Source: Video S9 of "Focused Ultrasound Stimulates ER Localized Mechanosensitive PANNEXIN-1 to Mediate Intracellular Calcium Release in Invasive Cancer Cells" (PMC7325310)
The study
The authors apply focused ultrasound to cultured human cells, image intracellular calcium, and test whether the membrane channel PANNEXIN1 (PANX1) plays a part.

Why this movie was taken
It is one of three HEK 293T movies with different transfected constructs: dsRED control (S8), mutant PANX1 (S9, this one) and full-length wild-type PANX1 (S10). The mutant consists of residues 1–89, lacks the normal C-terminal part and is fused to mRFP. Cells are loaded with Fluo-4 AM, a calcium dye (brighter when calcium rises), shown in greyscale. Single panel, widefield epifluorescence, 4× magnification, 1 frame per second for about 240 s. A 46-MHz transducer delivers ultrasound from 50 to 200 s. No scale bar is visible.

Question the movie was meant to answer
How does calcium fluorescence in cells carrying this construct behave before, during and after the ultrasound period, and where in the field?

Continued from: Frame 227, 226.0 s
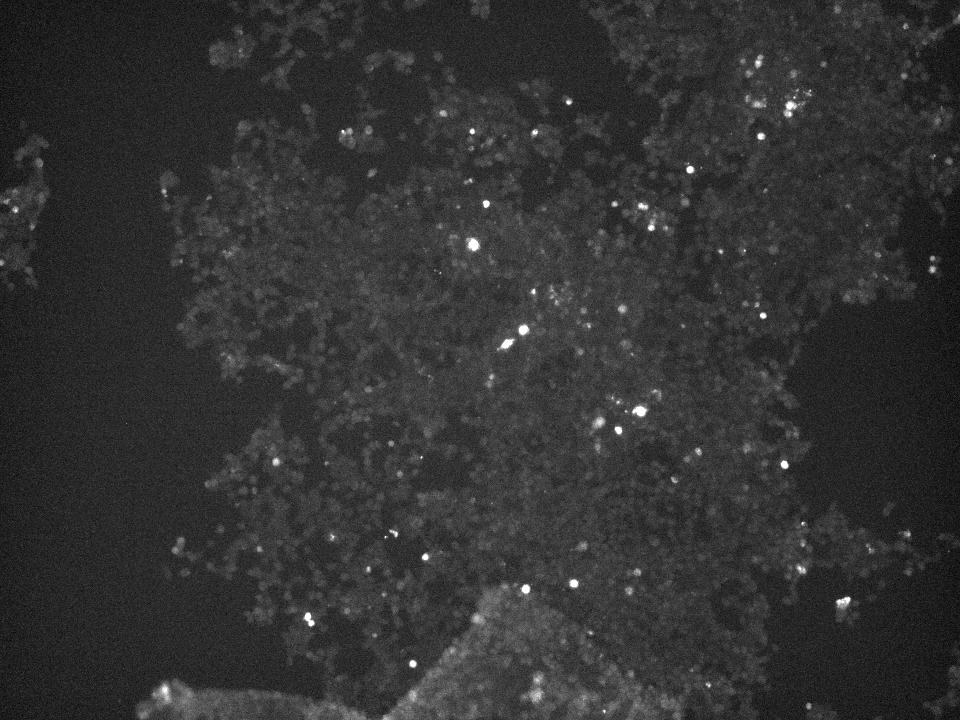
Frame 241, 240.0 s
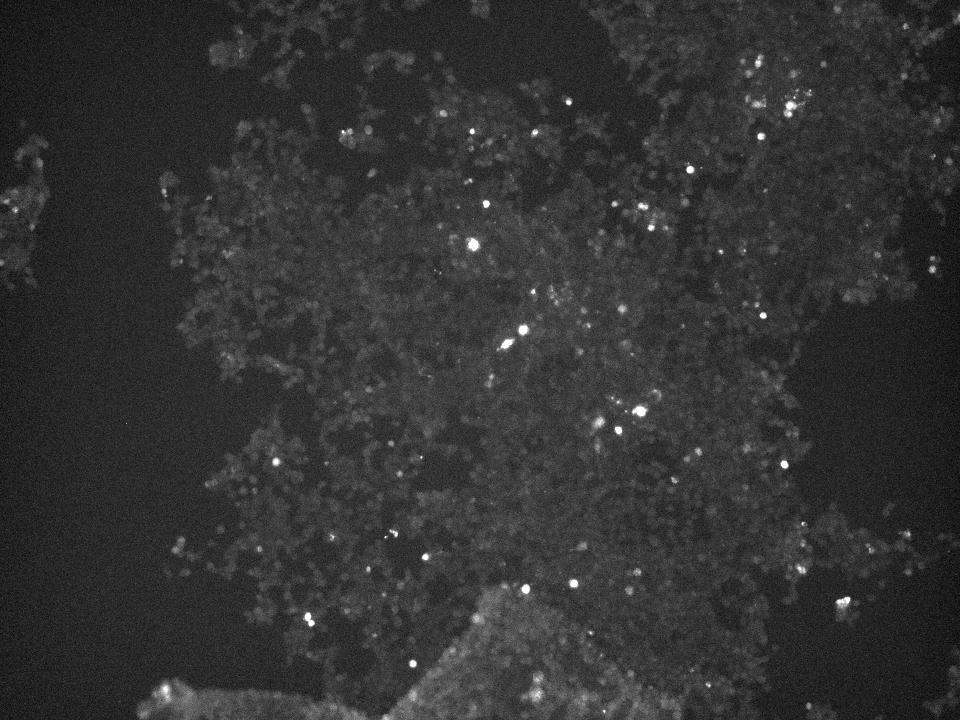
The sheet ends the recording at resting calcium, 40 s after ultrasound stopped, with no new responding group. The lower-left lobe cell is still getting brighter, without recruiting neighbours. Its calcium entry probably continues to outpace clearance, independently of the stimulus, and may mark early damage.

Across the whole movie, ultrasound moved loose cells almost at once and strained weakly held edges, yet most attached cells never raised calcium. The exception was a loose group of about a dozen mid-sheet cells that pulsed in turn, beginning more than 30 s into ultrasound and nearly ending before it stopped. Their clustering, and their absence from mid-sheet before the stimulus, suggests a weak, delayed response in a minority of cells rather than complete silence. No wave carried it to the rest of the sheet, so any ATP released did not reach an effective level widely.

The simplest reading is that residues 1–89 do not give these cells a strong, sheet-wide ultrasound response. Whether the sparse mid-sheet response comes from the fragment, from the cells' own PANX1 or other channels, or from uneven exposure cannot be told without seeing which cells express the construct.

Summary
HEK 293T cells keep cytosolic calcium low by pumping it outward and into the endoplasmic reticulum, and Fluo-4 reports any net rise. From 0 to 50 s the sheet was at rest, apart from rare single-cell events such as one pulse near the right edge at about 12 s. Ultrasound acted mechanically first: by 51 s loose bright cells were swept outward, probably by acoustic streaming, and a tethered cell at the upper gap was displaced.

A sparse calcium response followed. From about 83 s, separate mid-sheet cells fired one after another, about eleven by 140 s, most for 15–40 s before recovering. Silent cells lay between them and no wave formed. Later pulses were fewer and more scattered. A few cells showed longer rises: one in the upper-right cluster from about 113 s, two in the detached island from about 125 and 190 s, and one in the lower-left lobe that was still brightening at 240 s. Most cells never responded. Fragment expression was never visible.

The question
Before ultrasound, calcium fluorescence is steady and mid-sheet shows no pulses. During it, most of the sheet stays dim, but small, delayed, unsynchronised pulses cluster in mid-sheet between about 83 and 150 s: 11 of the 27 pulses starting at 80–140 s fall in a patch where about 3 would be expected by chance. Afterwards there is no rebound, and mid-sheet gives only one weak pulse near switch-off.

The companion movies, measured the same way, help. With full-length PANX1, about 108 pulses start at 80–140 s, most densely at nearly the same place in the field, and later pulses lie farther out. The dsRED movie has 15 and untransfected HEK 293T cells 7, neither clustered there. So this construct's response is far weaker than full-length PANX1, and slightly more focal than the controls. These are single cultures differing in density and brightness, and transfected cells are not identified, so the excess over dsRED cannot be credited to the fragment. The result fits residues 1–89 failing to support a strong, spreading response.

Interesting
1. The mid-sheet patch responds after a delay of more than 30 s. This could be the zone of strongest sound or flow stress, since edge material is pushed roughly away from it. In other HEK293T work, streaming shear was proposed as the main trigger of ultrasound-evoked calcium entry through transfected Piezo1 (PMC7804118), so channels other than PANX1 could contribute. I am fairly confident of the clustering, less of its cause. Repeats with the focus moved, sham recordings, an mRFP image and ATP-degrading apyrase would test it.

2. Attached material shifts outward during ultrasound and partly returns. The upper-gap cell moves by about half a cell width within seconds, and the folded layer by up to about one cell width more slowly; both start back at switch-off. Mid-sheet cells hardly move, so visible displacement and calcium pulses occur in different places. The movement is clear. Tracking beads at several powers would map the flow.

3. The lower-left lobe cell brightens from about 190 s and keeps brightening for 40 s after switch-off. Sustained calcium entry or early damage is likely, perhaps unrelated to ultrasound. Calcium-free medium and a dead-cell dye would separate these.

